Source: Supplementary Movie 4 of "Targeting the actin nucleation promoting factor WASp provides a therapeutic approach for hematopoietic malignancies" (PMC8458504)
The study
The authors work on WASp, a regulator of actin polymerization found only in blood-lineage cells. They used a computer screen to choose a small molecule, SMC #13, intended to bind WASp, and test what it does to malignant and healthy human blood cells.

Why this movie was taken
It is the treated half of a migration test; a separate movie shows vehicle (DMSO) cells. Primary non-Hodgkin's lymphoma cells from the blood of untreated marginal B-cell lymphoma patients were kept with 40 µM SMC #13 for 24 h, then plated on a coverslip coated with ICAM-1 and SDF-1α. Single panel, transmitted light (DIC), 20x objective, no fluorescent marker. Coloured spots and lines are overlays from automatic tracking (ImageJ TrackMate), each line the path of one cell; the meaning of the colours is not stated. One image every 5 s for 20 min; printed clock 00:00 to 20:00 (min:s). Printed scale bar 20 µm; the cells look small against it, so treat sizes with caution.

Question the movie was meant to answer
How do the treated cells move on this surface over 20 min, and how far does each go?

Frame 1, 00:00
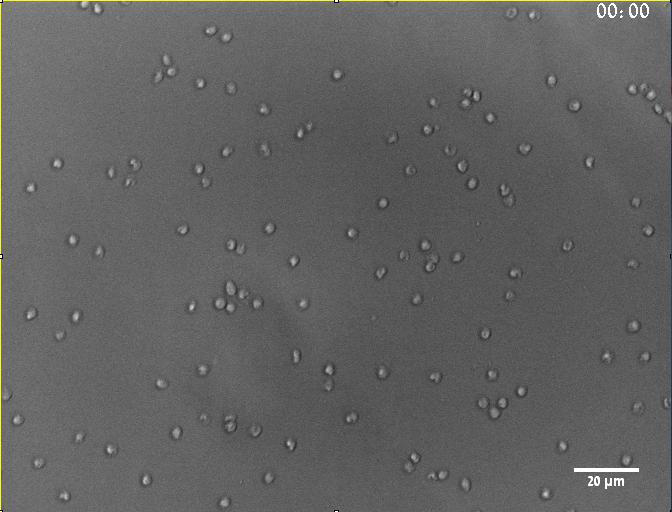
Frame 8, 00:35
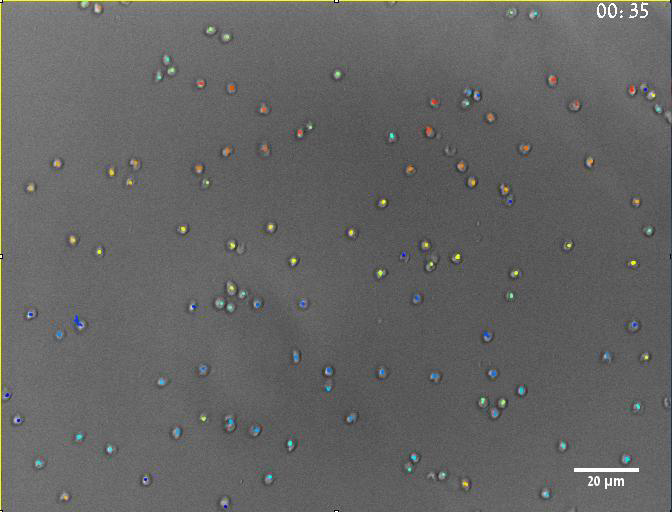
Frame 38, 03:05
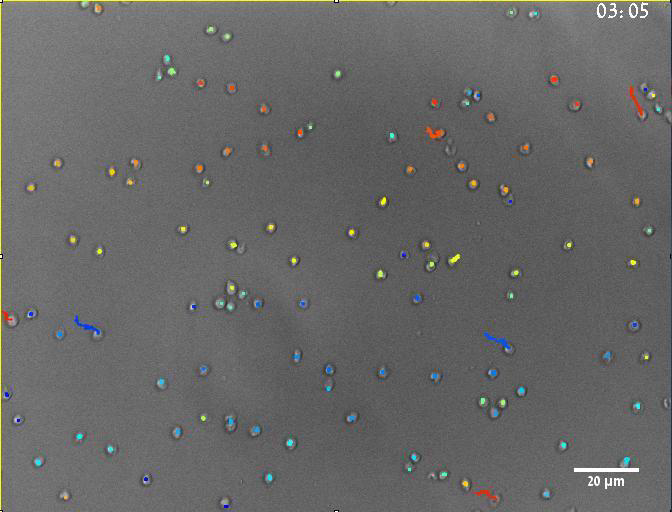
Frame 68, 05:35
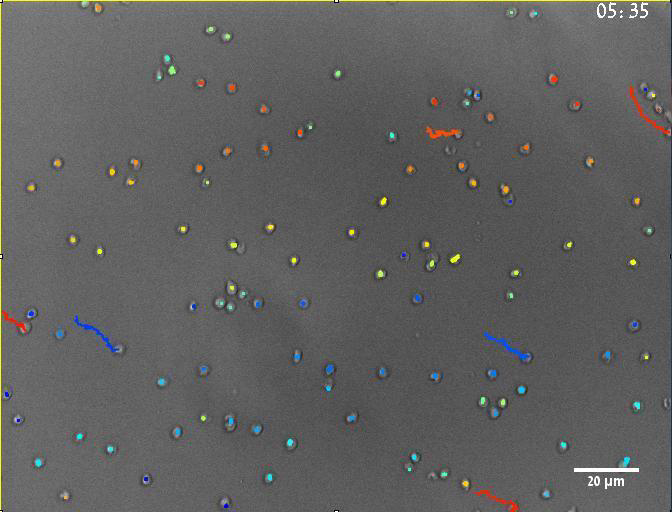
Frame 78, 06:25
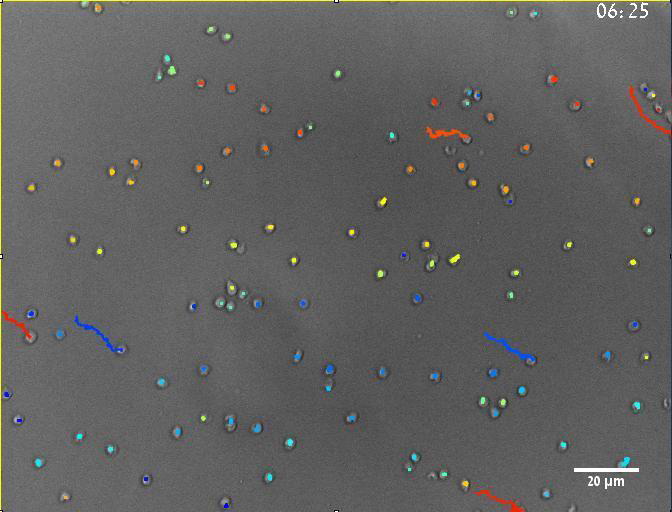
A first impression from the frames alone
Sub-cellular bodies travel about as fast as whole cells, then one stops for good. Seen: a faint body less than half a cell wide moves about three cell diameters toward the lower right in the first four minutes, then stays put to the end. Later bodies (ahead of the upper-centre cell, and one entering at the upper left near 16:40) cover about as much ground as cells. Established: near a wall, a small particle in shear flow, or sliding down a tilt, should usually move more slowly than a larger one. Inference: simple drift predicts a size dependence that is not obvious here. Either the cells are slowed by LFA-1 or other bonds, or the bodies ride higher in a flow, or they are not inert (for example platelets or motile cell fragments). The permanent stop suggests surface capture.

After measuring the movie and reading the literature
Small specks drift along with the cells
Tiny specks among the lymphoma cells jitter like inert particles, drift the same way as the moving cells and at least as fast, and can stick to the surface, which points to a slow fluid current, though no bead or dead-cell control exists to prove it.

No bead, fixed-cell or staining control exists, and none can be run on the movies, so a fluid current is inferred rather than shown.

The observation is real. The faint speck moves about 48 px from frame 1 to frames 40-48, then stays for the remaining 16 minutes with half-pixel scatter, while anchored cells move 0.1 px or less. Four specks were seen moving in this movie, all toward the lower right. One of the four is captured for good by measurement; a second seems to stop near the end; a third pauses and resumes. Net speeds of the three tracked are 0.70-1.16 px/frame; five moving cells have a median of 0.84.

The specks look passive. Their jitter grows with time lag while moving and vanishes on capture. With the pixel size implied by Fig. 3d, their diffusion is near the thermal rate for a radius of about 1.5-2 um (assumed density and viscosity).

Across five drifting movies, 46 of 56 specks move within 45 degrees of the cells' heading, which differs between movies. Ten do not, mostly in Movie 2, where false hits are possible; Movie 1 gives two specks only. In Movie 8, cells and 63 speck tracks show no net drift, while the same detector sees drift in Movie 6.

One measurement went against a simple flow. Shear flow predicts small specks at 0.65-0.95 of cell speed. Measured over equal windows, specks are 2.7, 1.44, 1.21 and 1.72 times as fast as jittering cells in the main movie and Movies 3, 2 and 6; three of four intervals exclude equality. Among the fastest windows the two are closer. So the reader's alternatives are partly right: cells are probably held back by surface contact, or specks ride higher than modelled. Brightness flicker gave no support for the latter. Sliding down a tilt predicts much slower specks and is unlikely. LFA-1 itself is untested.

The paper describes random movement, plots cell paths only, and in the passages and Figs 3, 4 and 6 examined mentions neither specks nor drift. Using passive particles to expose drift is known (PMC4334969). What remains new is small: these movies contain such particles, and they share the cells' drift. This suggests some scored displacement is passive transport. It does not show that cells do not crawl: crawling B cells can diffuse at similar rates (PMC5895587). Beads of two sizes and fixed cells would decide.

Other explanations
1. Cells slowed by transient bonds or contact (LFA-1 or other), on top of flow. This is an addition, not an alternative. Raised to about 60% as a contribution, because bodies outrun the average jittering cell. Which bond is untested.
2. Sliding down a tilted slide: predicts bodies at roughly 0.1-0.34 of cell speed; measured ratios are 1.2-2.7. About 4%. If cells were strongly held by bonds while bodies were free, this would be harder to exclude.
3. Motile fragments or active bodies: would need to share cell headings in several movies, not drift in Movie 8, and jitter at about the thermal rate. About 5%; no viability or actin stain.
4. Stage or registration drift: excluded in the main movie; not measured in the others.
5. Noise or tracking artefact: excluded for B; possible for part of the Movie 2 and Movie 8 detections.

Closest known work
Nearest: PMC4334969 (opened), T cells in lymph node. Same: passive particles are used to measure background drift, with a warning that drift mimics directed migration. Differs: in tissue, two-photon, and drift corrected. What is left as new: only that such particles are present, unremarked, in these movies and share the cells' drift.
PMC8401815 (opened): micrometre particles sized by Brownian motion with shared drift removed; no cell assay.
PMC5895587 (opened): B-lymphocyte motility on 2D matrix; reports genuine random walks, D 4.5-14.3 um2/min (0.075-0.24 um2/s). This overlaps or exceeds our cell D, so thermal-looking jitter alone does not prove cells passive.
PMC3118187 (opened): chamber built to suppress flow.
PMC12198726, PMC4968475 (search abstracts only): particles near a wall in shear.

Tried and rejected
Body A first taken for the described body; it does not stop for good, and B, lower left of the (425,255) cell group, fits. Strict detector found too few bodies; a run gave no output. Path of A after about frame 135 is unreliable. Brightness flicker as a sign of vertical motion: no clear difference (CV 0.08, 0.21, 0.12 mobile vs 0.12 stuck), so it does not support bodies bobbing in height. Tracks picked by net displacement are biased, so checks select by diffusivity; that selection also admits some held or edge-jittering cells. A first estimate that bodies move at 0.8-1.1 of cell speed was replaced by a check. Unit conversion in a check failed and was done by hand. Movie 8 in the stricter detector gave only 1 body; its null rests on a check, whose lists include some false hits. Literature searches found no exact match.

